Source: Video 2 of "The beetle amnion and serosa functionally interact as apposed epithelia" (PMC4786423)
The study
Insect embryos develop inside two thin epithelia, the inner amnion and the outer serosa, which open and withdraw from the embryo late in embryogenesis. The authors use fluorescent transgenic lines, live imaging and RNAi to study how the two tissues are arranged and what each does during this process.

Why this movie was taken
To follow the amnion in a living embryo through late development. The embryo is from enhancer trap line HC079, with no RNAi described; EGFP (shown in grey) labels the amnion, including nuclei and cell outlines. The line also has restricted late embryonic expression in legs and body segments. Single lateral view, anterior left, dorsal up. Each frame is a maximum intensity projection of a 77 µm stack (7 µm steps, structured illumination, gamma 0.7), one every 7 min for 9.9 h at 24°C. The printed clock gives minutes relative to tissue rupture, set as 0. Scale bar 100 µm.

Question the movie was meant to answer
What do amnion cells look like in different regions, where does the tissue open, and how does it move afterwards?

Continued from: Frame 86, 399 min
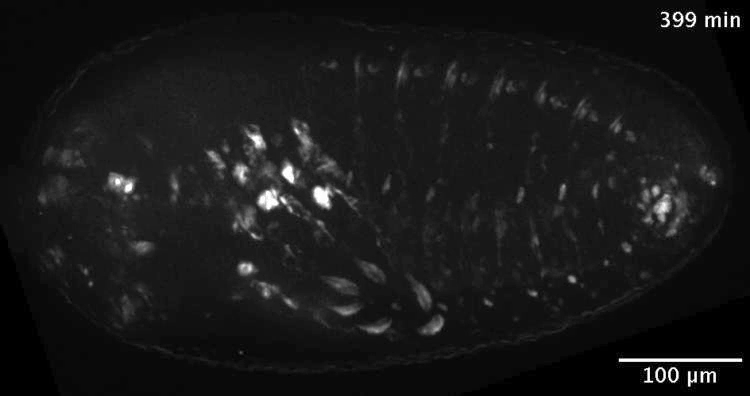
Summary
The beetle amnion is a stretched epithelium that opens over the head, peels off the embryo and folds over the yolk as the flanks close the back. From -196 to -63 min it stays closed: the trunk sheet is drawn out dorsoventrally, while anterior ventral head cells carry stronger EGFP and take on rounded, bright-rimmed outlines. These cells condense from about -49 min, and the tissue recoils there at 0 min. A hole about 80 µm long at 14 min becomes a free edge crossing the flank by 28 min. The edge sweeps posteriorly, ventral end leading, and clears the abdomen by 56 min. The folded amnion then forms a dorsal cap, which pinches at 63 min and spreads by 91 min. The flank and the cap's ventral border rise together, mainly from 112 to 182 min. The amnion is almost gone from view by 245 min, and the embryo then rolls and probably bends ventrally. The unlabelled serosa probably supplies much of the pull.

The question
The movie answers this partly: clearly for cell appearance and the general path, less so for the exact tear and final fate. At -196 min, the trunk sheet shows widely spaced nuclei among long dorsoventral lines, whereas a distinct anterior ventral patch has larger, brighter nuclei and a reticulated texture. The amnion opens within that territory: the recoil at 0 min and the rimmed hole at 7–14 min show it, although projection hides the first tear. The 28–56 min frames show it withdrawing from anterior to posterior and folding dorsally; at 42 min a slanted edge joins the head flap to the trunk sheet. The same study's Video 1 shows a similar slanted, ventral-leading edge in another recording. Compaction and loss from view follow (63–245 min), but internalisation is not demonstrated. One side of one embryo cannot show how constant the details are.

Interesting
1. The opening site is visibly different long before rupture, and its cells condense about 50 min ahead. They may be a specialised territory that contracts and starts the tear. I am confident of the sequence, less of the cause. Ablating this patch, or imaging myosin while inhibiting contraction locally, would test it.

2. Withdrawal is uneven: the sheet snaps off the head (21–28 min), slows at 42 min and slips off the abdomen (49–56 min). Stored tension may be released as the edge passes the embryo's curved ends, or the first jump may mark the serosa's own opening. The study's Video 3 hints at this: head amnion retreats, nearly pauses for about 5 min, then moves again as the serosa starts to withdraw, though in separate embryos. The jumps are clear, the mechanism a guess. Faster imaging of both labelled tissues in one embryo, with laser cuts, would separate amniotic tension from serosal pull.

3. The dense anterior plug disappears by 175 min, with a brief notch behind it at 168 min, while flank advance is roughly twice as fast as before. Sinking of the extraembryonic tissue might ease closure, but I have low confidence; the plug could simply move out of view. Dorsal or light-sheet imaging of both tissues, plus ablation of the plug, would test this.

